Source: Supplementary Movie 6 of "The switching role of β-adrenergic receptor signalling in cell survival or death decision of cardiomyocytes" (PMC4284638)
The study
The authors combine a mathematical model with experiments on cultured adult rat ventricular myocytes to ask how the strength of β-adrenergic stimulation (isoproterenol, ISO) bears on cell fate.

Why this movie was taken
It is the ionomycin-only condition (label "Iono"), without ISO, to compare with cells preincubated with ISO before the same challenge. Ionomycin (a calcium ionophore) was used at 3.5 µM. Freshly isolated myocytes were plated on laminin and imaged live at 37 °C on an automated microscope (IN Cell Analyzer 1000). Single panel, greyscale transmitted light, no fluorescent marker. The authors scored cells by counting those that are rod-shaped with intact sarcomeric structure. The printed clock runs from 0:00 to 9:00, apparently hours:minutes; about 55 distinct frames fit 10-min intervals, as in the Methods. The caption instead says 5 h at 5-min intervals, so timing is not fully certain. No scale bar in the frames.

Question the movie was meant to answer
Does the shape or internal structure of the myocytes change over time in ionomycin, in which cells, and when?

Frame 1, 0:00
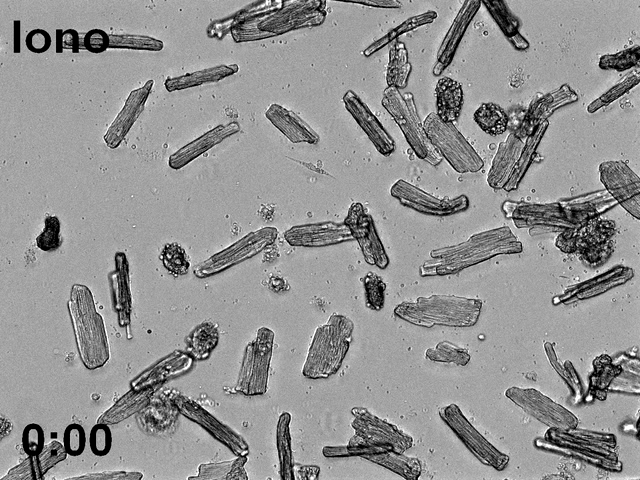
These are adult rat ventricular myocytes, separated enzymatically and held on laminin. Each cell is packed with parallel myofibrils, and mitochondria between them supply ATP. In a healthy myocyte, a brief calcium rise triggers contraction; SERCA and the sodium-calcium exchanger then clear the calcium, and ATP lets myosin release actin so the cell relaxes back to a rod. Rod shape therefore reports low resting calcium, sufficient ATP and an intact membrane.

Ionomycin carries calcium across membranes, bypassing the normal channels. The experiment asks how long pumps and mitochondria can hold off that load without prior ISO. If they fail, sustained calcium and falling ATP would be expected to lock the myofibrils into hypercontracture. Calpain activity or mitochondrial permeability transition could contribute, although in isolated adult cardiomyocytes ionomycin loaded mitochondria with calcium without the calcein loss that marks pore opening (PMC5487341). Transmitted light cannot separate these causes.

At 0:00 most myocytes are still relaxed: they are long rods with stepped, blunt ends, where they once joined neighbours at intercalated discs, and lengthwise striations consistent with ordered myofibrils. A minority are already short, dark and granular with blebbed surfaces, such as the two rounded cells beside the broad rods in the close-up. These probably hypercontracted during isolation or plating, so they should be counted as baseline loss rather than attributed to ionomycin.

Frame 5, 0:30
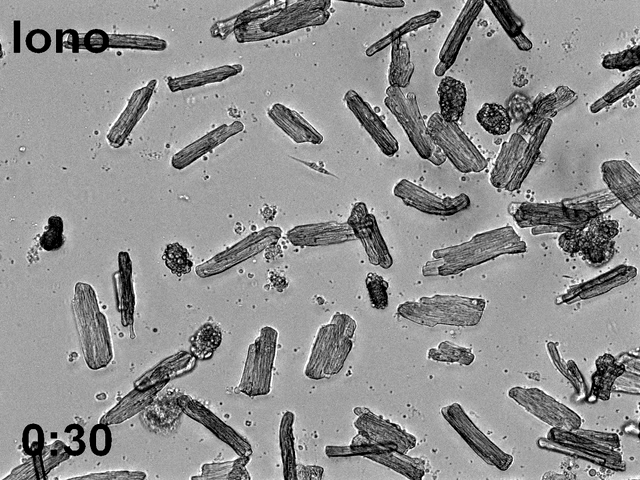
The rod-shaped myocytes come through the first 30 min without hypercontracting: I can follow the same rods throughout, and they keep their length, stepped ends and lengthwise striations. Ionomycin at high effective load can hypercontract myocytes within minutes, so the calcium entering here is probably still matched by extrusion through the sodium-calcium exchanger, SERCA uptake and mitochondrial buffering, with enough ATP to let crossbridges detach. Weak ionophore delivery would look the same, and the frames do not show when the drug was added.

The already rounded cells stay short, dark and blebbed, as expected if their myofibrils are irreversibly collapsed, so the baseline loss has not grown. Small round bodies become more obvious beside several rods by 0:10, and a small bump appears on the inner side of the bent myocyte by 0:20. These could be early membrane blebs or shed vesicles, but settling debris or a focus shift is equally plausible, and none accompanies shortening.

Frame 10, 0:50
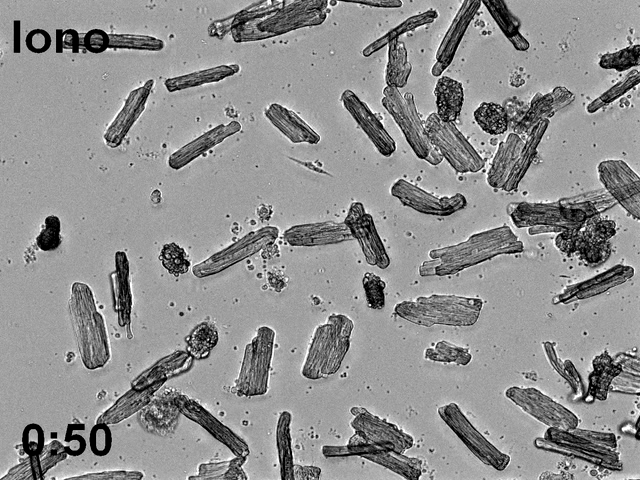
The rod-shaped myocytes still hold their relaxed form at 0:50. The rods I can follow keep their length, stepped ends and lengthwise striations, so no new cell has gone into hypercontracture. Calcium entry, if ionomycin is acting at full strength, is therefore probably still being balanced by extrusion and uptake, with ATP sufficient for crossbridges to detach. An intact outline does not prove normal calcium, though, because a modest sustained rise could leave rod shape unchanged.

The bent myocyte is the one local exception. The bump on the inner side of its hooked end is clearer by 0:40 and persists at 0:50, which makes a passing focus change less likely. Its end-to-end span has fallen by only a few per cent as the hooked tip tucks slightly inward, so this is probably a membrane bleb or the start of local buckling at the bend rather than whole-cell contracture.

The baseline rounded cells remain collapsed and blebbed, with no sign of recovery.

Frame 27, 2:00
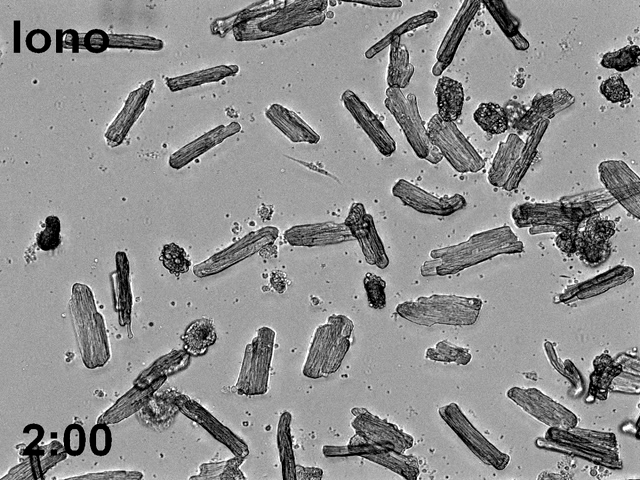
The first rod-shaped myocyte has gone into hypercontracture. The slender rod beside the dark, irregular cell at the field's edge is still long and striated at 1:50, but by 2:00 a short, dark, blebbed body sits around the middle of its former position. The collapse therefore took no more than about 10 min with no obvious shortening beforehand, suggesting a threshold failure rather than slow shrinkage. Calcium entry probably outran extrusion and mitochondrial buffering, and the myofibrils then contracted without relaxing, crushing the sarcomeres and pushing out membrane blebs. ATP loss with rigor could contribute, and transmitted light cannot separate the two.

Most other rods I can follow keep their length and striations. The bent myocyte is drifting: its hooked tip keeps tucking in beside the bump and its span is about 6% shorter than at the start, so one end may already be over-contracting slightly. Tolerance therefore differs between cells, perhaps through pump capacity, energy reserve or isolation damage. One loss could also be spontaneous death in culture, so it cannot yet be pinned on ionomycin.

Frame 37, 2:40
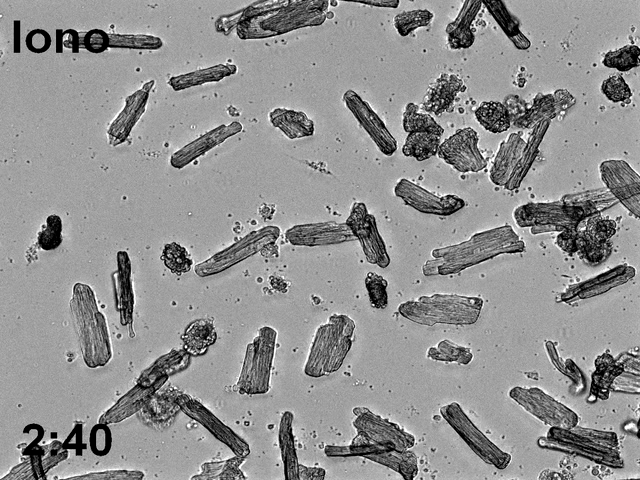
Hypercontracture now spreads beyond single cells, and a touching group of myocytes fails almost together. Its members are still long and striated at 2:20, but by 2:30 the pale rod and the short cell at its end have been replaced by two dark, blebbed lobes. The slender rod across their top has shrunk to a stub, and the broad neighbour has become a fan, compacted toward the cluster but still striated at its far end. A rod at the upper edge has pulled its free end into a dark knob, so contracture can be partial. The bent myocyte is a second such case: its hooked tip folds into a dark knob at 2:20, while the rest stays striated.

Such synchrony suggests coupling: in other preparations, hypercontracture spreads between paired cardiomyocytes through gap junctions (PMC12325465), and mechanical tugging could also contribute. However, an unconnected small rod loses about a fifth of its length in the same 10 min, so a shared calcium threshold or a disturbance of the whole dish remains possible. A thin spindle cell, probably a fibroblast, breaks into granules and the collapsed cell touching the group turns paler and looser, so damage is not limited to living myofibrils. Most other rods hold their shape, and these clustered losses make coincidental spontaneous death less likely.

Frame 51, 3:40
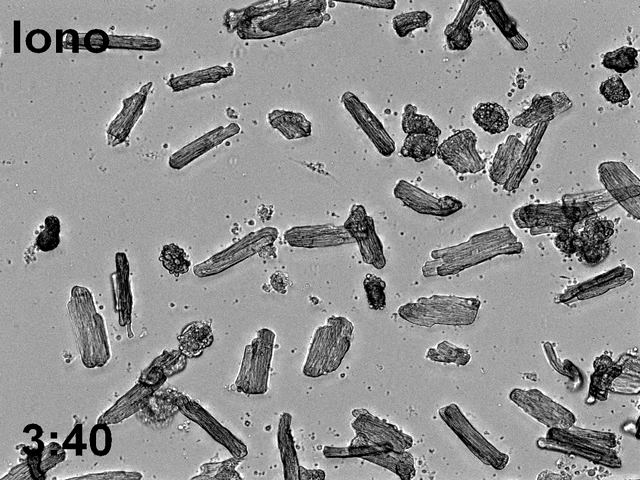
The outbreak of abrupt hypercontracture pauses, but contracture continues slowly in some cells. No rod I can follow collapses suddenly over this hour, and the paired rods beside the fan-shaped myocyte keep their length and striations, so failure has not kept jumping between neighbours. This weakens the idea of a self-propagating wave and fits cell-to-cell differences in tolerance. Meanwhile the upper of the two joined rods draws in and thickens, and a slender rod at the field's edge broadens behind the clock. The narrow dark rod near the tapered myocyte is now about 9% shorter than at the start, so these cells are probably carrying a sustained calcium load without tipping over.

The injured cells neither recover nor worsen much. The fan stays compacted but striated at its far end, the lobed pair stays collapsed and the bent myocyte keeps its knob. Such arrested contracture could reflect crossbridges locked in rigor or sarcomeres already disrupted, since either would prevent relaxation.

Debris is also lost. A granular, already collapsed cell above the lobed pair and a rounded, out-of-focus body beside the cluster are both still present at 3:30 and gone by 3:40. The rounded body had wobbled beforehand, so it was loosely held. Both probably detached from the laminin, and their loss should not be scored as new death.

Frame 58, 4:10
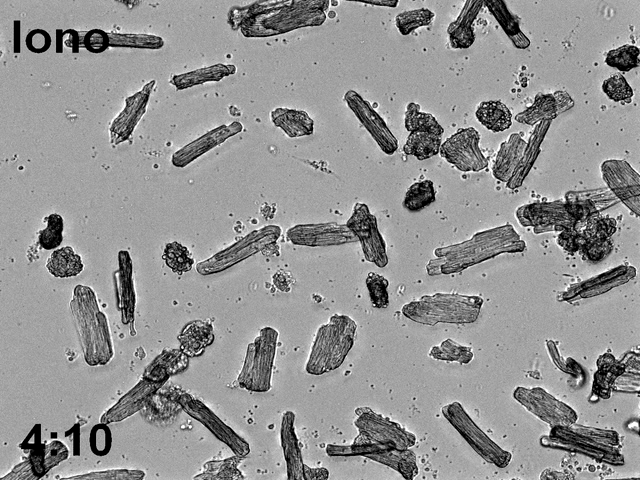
The bent myocyte, contracted until now only at its knobbed, hooked end, goes into full hypercontracture. It is still mostly striated rod with a dark knob at 3:40, but by 3:50 it is one compact, dark body less than half its former length, and it stays that way through 4:10. Partial contracture was therefore not a stable endpoint here: the relaxed segment held for about 80 min after the knob formed at 2:20, then failed within 10 min. The damaged end probably kept loading the rest of the cell with calcium or draining its ATP until extrusion failed. The cell touches no neighbour, so gap-junction spread is not needed to explain this loss.

Other myocytes contract more gradually. The slender rod at the field's edge, partly hidden by the clock, draws its far end back and is a short dark stub by about 4:10, and the upper joined rod keeps compacting. The fan-shaped myocyte remains compacted but striated, and a gently curved rod beside a blebbed round cell keeps its length, so tolerance still varies between cells.

The granular round cell beside the dark two-lobed body at 4:10 replaces no rod. It probably drifted in already collapsed, and should not be scored as a new death.

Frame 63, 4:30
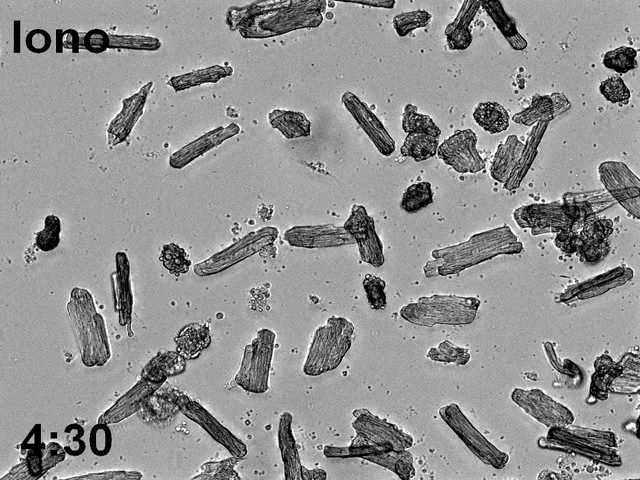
No rod-shaped myocyte I can follow collapses abruptly over these 20 minutes. Most, including the gently curved rod, keep their length and lengthwise striations, so they are probably still matching calcium entry with extrusion and have enough ATP to stay relaxed. Slow loss of length goes on in others: the upper joined rod is now short and dark at one end, and the broad, tapered myocyte below the stepped rod is roughly a tenth shorter than at the start. The myocyte that contracted fully by 3:50 remains a compact dark body and the fan-shaped cell stays partly contracted, so neither relaxes nor visibly worsens.

The sudden changes are among cells and remnants that were already dead or loosely held. The granular round cell that appeared beside the two-lobed body is gone by 4:20, which supports the view that it drifted in already collapsed and never attached firmly to the laminin. Below the gently curved rod, a small granular remnant shifts and loosens into a cluster of vesicles by 4:20, probably late breakup of cell debris, though it may simply have rolled over. Neither change should count as a new ionomycin death.

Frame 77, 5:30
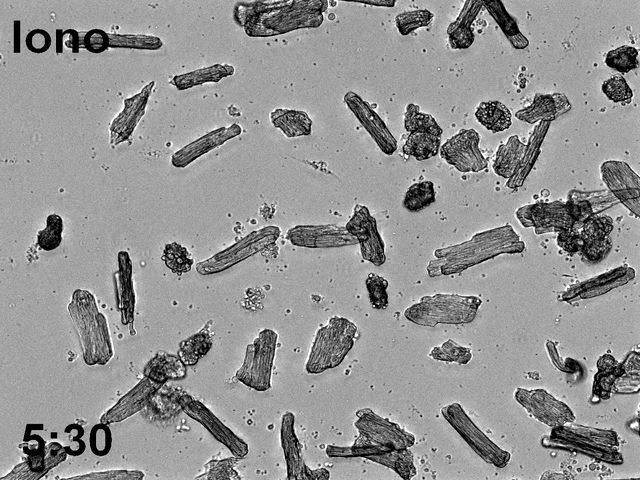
Contracture keeps progressing in a subset of myocytes during this hour. The broad member of the pair beside the fan-shaped cell draws its lower end in between 4:30 and 4:40 and stays shorter, with its striations less straight, while its slender partner barely changes. The upper joined rod has become a short, dark, irregular body by about 5:00. The broad, tapered myocyte is now about 15% shorter than at the start, and the short, broad myocyte below the loose vesicle cluster flares at its lower end as it shortens. These cells probably cannot fully clear their calcium or are losing ATP gradually. Others hold out: the gently curved rod, the broad stepped rod and several slender rods keep almost the same length and their striations. The fan-shaped myocyte still holds its partial contracture, so this state can last for hours without progressing, unlike in the bent cell.

An already rounded cell at the end of the joined rods also breaks down. It starts deforming by 4:50, then becomes smaller, darker and irregular, with a ragged trail of granules on its outer side. It is probably shedding blebs or losing contents through a ruptured membrane, though tension from the contracting rod beside it or rolling could contribute. This is late breakup of a collapsed cell and does not reduce the rod count.

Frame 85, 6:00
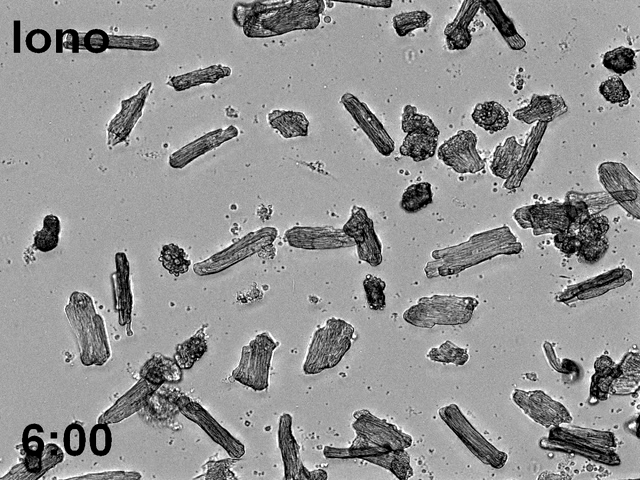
A slowly shortening cell now takes a sharper step: the short, broad myocyte below the loose vesicle cluster contracts at its upper end. That end is still smooth and blunt at 5:50, although the lower end had already flared and the cell had lost about a tenth of its length; by 6:00 the upper end is darker, knobbly and slightly wider, while the middle remains striated. This looks like local hypercontracture, in which calcium probably exceeds clearance, or ATP runs short, at one end first. The bent cell and the fan-shaped one show that such a cell may either collapse or stay arrested, so I would not yet score it as lost.

The broad, tapered myocyte keeps losing length at a steady 6-7% of its starting length per hour, still striated, and the upright rod crossing its horizontal neighbour is shortening too. The gently curved rod and the broad stepped rod keep almost all their length, so tolerance still varies from cell to cell. The fan-shaped myocyte is unchanged. The loose vesicle cluster lies flat at 6:00, as it also did at 5:20 before rounding up again, so a poorly attached remnant is rocking and this is not a new death.

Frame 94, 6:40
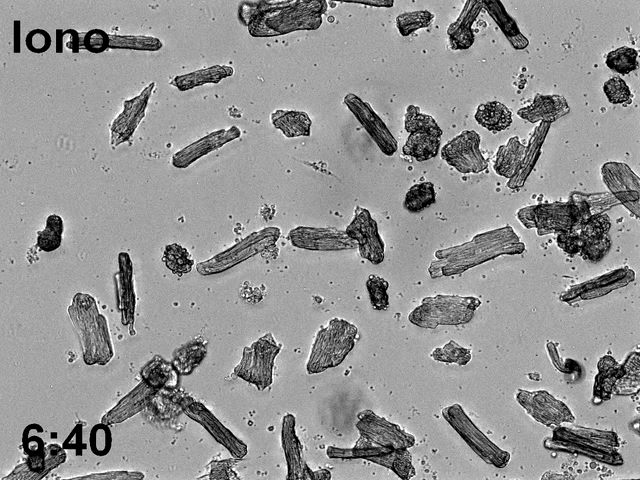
The contracture that began at one end of the short, broad myocyte now involves more of the cell, but it advances slowly. By 6:10 its upper end has pulled out into a pointed corner, and by 6:40 both ends are ragged and the body is somewhat more compact, about a fifth shorter than at the start, with striations still visible between the ends. Some sarcomeres probably remain ordered while others are overcontracting, and points still anchored to laminin may be resisting the pull and drawing out the corners. Unlike the bent cell, it has not collapsed within 10 min, so it is damaged but not yet rounded.

It is not alone. The broad, tapered myocyte below the stepped rod is now nearly a quarter shorter than at the start, the broad myocyte beside the slender dark rod has lost about a tenth, and the upright rod crossing its horizontal neighbour keeps drawing in. All three still show striations. The broad stepped rod and the gently curved rod barely change, so these probably still clear calcium and keep enough ATP to relax.

The loose vesicle cluster alternates between rounded and flattened forms, which fits rolling of a poorly attached remnant.

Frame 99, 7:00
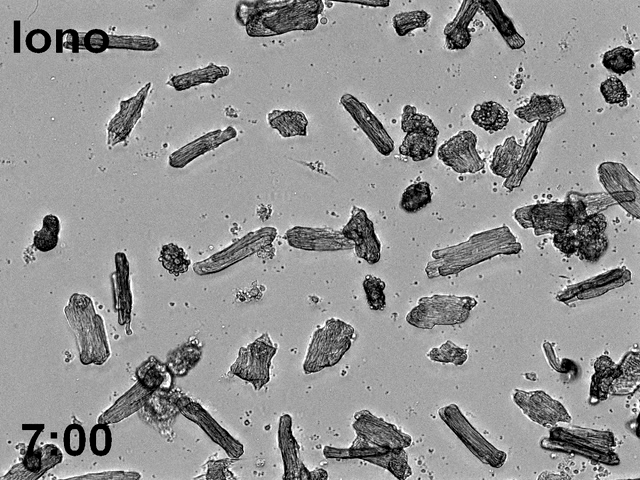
The myocytes are changing slowly rather than abruptly over these 20 minutes. No rod I can follow collapses, and the gently curved and broad stepped rods keep their lengthwise striations and nearly all their length. Those cells are probably still clearing calcium and have enough ATP to relax, although weakening ionophore activity remains possible. The broad, tapered myocyte continues its gradual loss of length, now about a quarter below its start, and its blunt end is being drawn toward a small dark corner, which suggests that one point still holds to the laminin while the rest pulls in.

The short, broad myocyte that has been contracting since about 6:00 stays ragged but striated, with little further compaction. Its contracture has slowed, as in the fan-shaped cell, so partial injury does not always run quickly to full collapse. The myofibrils may be held in rigor or still anchored at their ends, which these images cannot distinguish.

The compact dark body below the fan-shaped myocyte rocks at 6:50 and settles back by 7:00, and the loose vesicle cluster spreads out again. Both probably reflect weak attachment of collapsed cells or remnants to the laminin, so neither adds to the death count.

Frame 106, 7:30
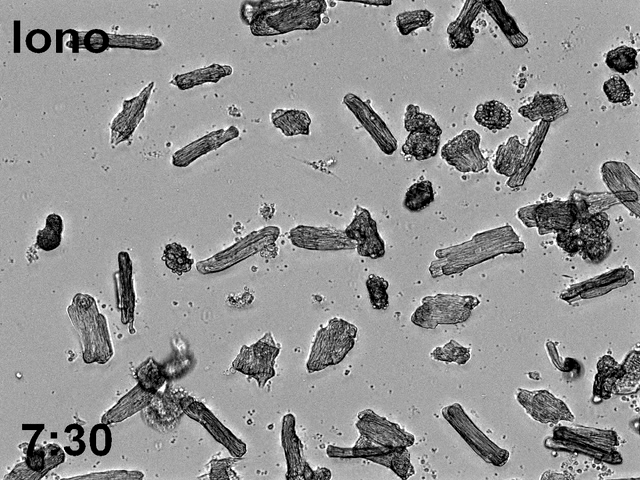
Several injured myocytes move from partial to deeper contracture in this half hour. The short, broad myocyte, which had slowed, compacts again between 7:00 and 7:20: its upper shoulder collapses into a thin drawn-out spike, a second spike sharpens below, and the striations between them give way to a granular body. Its remaining ordered sarcomeres probably failed, while two anchored points held to the laminin. The upright rod crossing its horizontal neighbour also shortens faster, with its lower end bunching into a dark lobe by 7:30, although the neighbour it touches stays long and striated. The broad stepped rod and the gently curved rod still keep nearly all their length, so survivors remain.

At the joined rods, the upper rod, already short, is a compact dark body by 7:10. In the same interval the granular collapsed cell attached to it turns from a sharp oval into a blurred, curved shape and stays so through 7:30. That cell has probably tilted up off the laminin, out of focus, while still tethered; the contracting rod may have pulled it. Rupture could also reshape it, but the blur favours lifting. Loss of adhesion in this dead cell is not a new death, whereas the upper rod beside it should be scored as lost.

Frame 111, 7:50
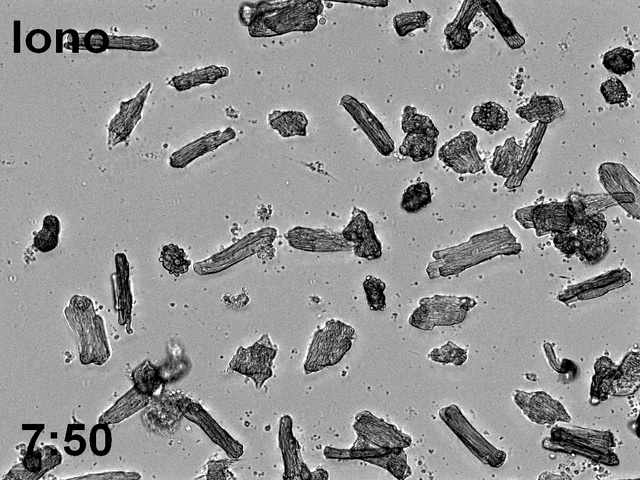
No myocyte collapses abruptly in these 20 minutes, but the slow contracture goes on. The broad, tapered myocyte, still striated, is now roughly 30% shorter than at the start, and the upright rod crossing its horizontal neighbour ends in a dark, rounded lobe. The short, broad myocyte with two drawn-out spikes keeps its outline from 7:30 while its striations fade further. A fixed outline cannot show whether its myofibrils are in rigor or still held by anchorage to laminin. The gently curved and broad stepped rods keep their lengthwise striations and almost all their length, so these probably still clear calcium well enough to relax.

The brief, reversible changes are in dead-cell remnants. The loose vesicle cluster below the gently curved rod stands up compactly at 7:40 and lies flat again by 7:50, and a tuft of blebs on the granular collapsed cell between the joined rods lifts and settles over the same period. Because both changes reverse together, medium or stage movement probably rocked these weakly tethered remnants; they are not signs of new blebbing or death. The tilted body at that junction stays blurred and attached to the compact dark upper rod, while the lower rod remains extended.

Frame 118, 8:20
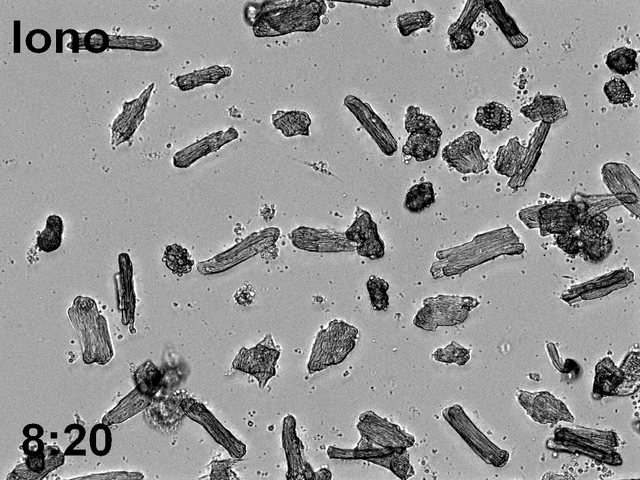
Two cells at the same side of the field change between 8:00 and 8:20. A dark, irregular, already injured cell lying on a pale broad one pulls in its lower end at 8:10 and is a compact dark block by 8:20. It was never a clean rod, so this looks like the last contraction of a damaged cell and not the loss of a healthy one.

The pale cell bridging the dark, blebbed cluster and the broad rod at the field's edge changes at 8:10. Its striated body narrows and separates from the thin rim that had run along its upper edge, leaving a gap that persists to 8:20. The span between its neighbours is essentially unchanged, so this is not end-to-end hypercontracture. Probably the cell contracted or folded sideways within the pile, though a shift or roll could look similar, and I would not score it as lost. A striated dark rod in the same pile has drawn into a broader block.

The broad, tapered myocyte continues to shorten, while the gently curved and broad stepped rods keep their length and striations and the spiked short myocyte holds its outline. The loose vesicle cluster rounds up at 8:10, and a round granular remnant appears below the kidney-shaped collapsed cell at 8:10 only. Both fit unattached debris, not new deaths.

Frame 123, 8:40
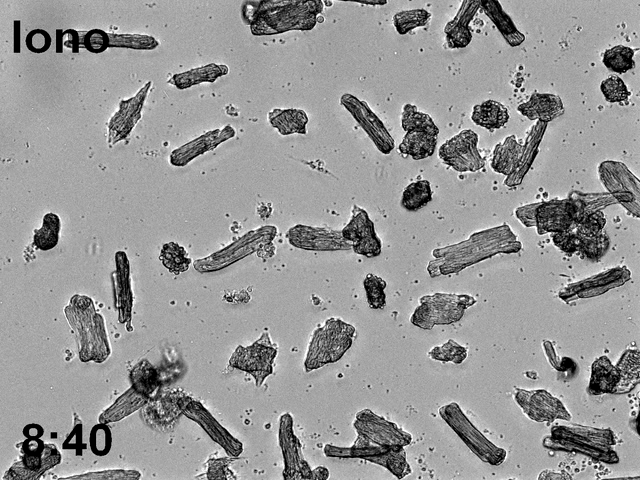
The tolerant myocytes remain relaxed over these 20 minutes: the gently curved and broad stepped rods keep their lengthwise striations and length. Calcium clearance and ATP supply are therefore probably still sufficient there for crossbridges to detach, though fading ionophore activity would look the same. The broad, tapered myocyte keeps drawing in its body behind one thin anchored corner, so slow contracture has not stopped.

The pale myocyte bridging the blebbed cluster and its neighbour keeps its narrowed body and separate upper rim without drawing the two closer, so the change at 8:10 was a single local folding or contraction rather than the start of a collapse. The dark edge cell that compacted by 8:20 stays a dense block and does not relax. A few small round bodies along the cluster's edge rearrange, which fits loose vesicles more than fresh blebbing. The fan-shaped myocyte stays compacted but striated, so its injury remains arrested after about six hours.

The loose vesicle cluster below the gently curved rod stays upright at 8:30 and lies flat by 8:40, again the rocking of a poorly attached remnant and not a new death.

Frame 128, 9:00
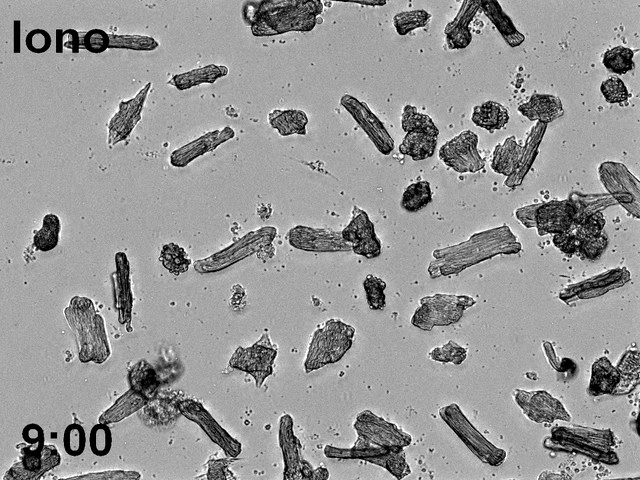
The tolerant myocytes end the movie still relaxed: the gently curved rod, the broad stepped rod and several slender rods keep their lengthwise striations and nearly their starting length. The fan-shaped cell and the spiked short myocyte hold their arrested contracture. The loose vesicle cluster rounds up and then stands upright, a movement of weakly held remnants. The dark collapsed cell that shifts slightly in outline is what remains of the upper joined rod; the lower rod stays extended.

Over the whole movie, cells in ionomycin alone did not fail together. Abrupt hypercontracture came between about 2:00 and 3:50, but slow contracture ran from then to the end: the broad, tapered myocyte lost about a quarter of its tip-to-tip length and more of its body, the broad cell beside the slender dark rod about 16%, and the narrow dark rod about 19%. The early losses were probably cells with little calcium-clearing or energy reserve, and the slow ones may carry a moderate, sustained load, though neither was measured. Attributing the losses to ionomycin needs an untreated control, and any effect of ISO preincubation needs the matching movie.

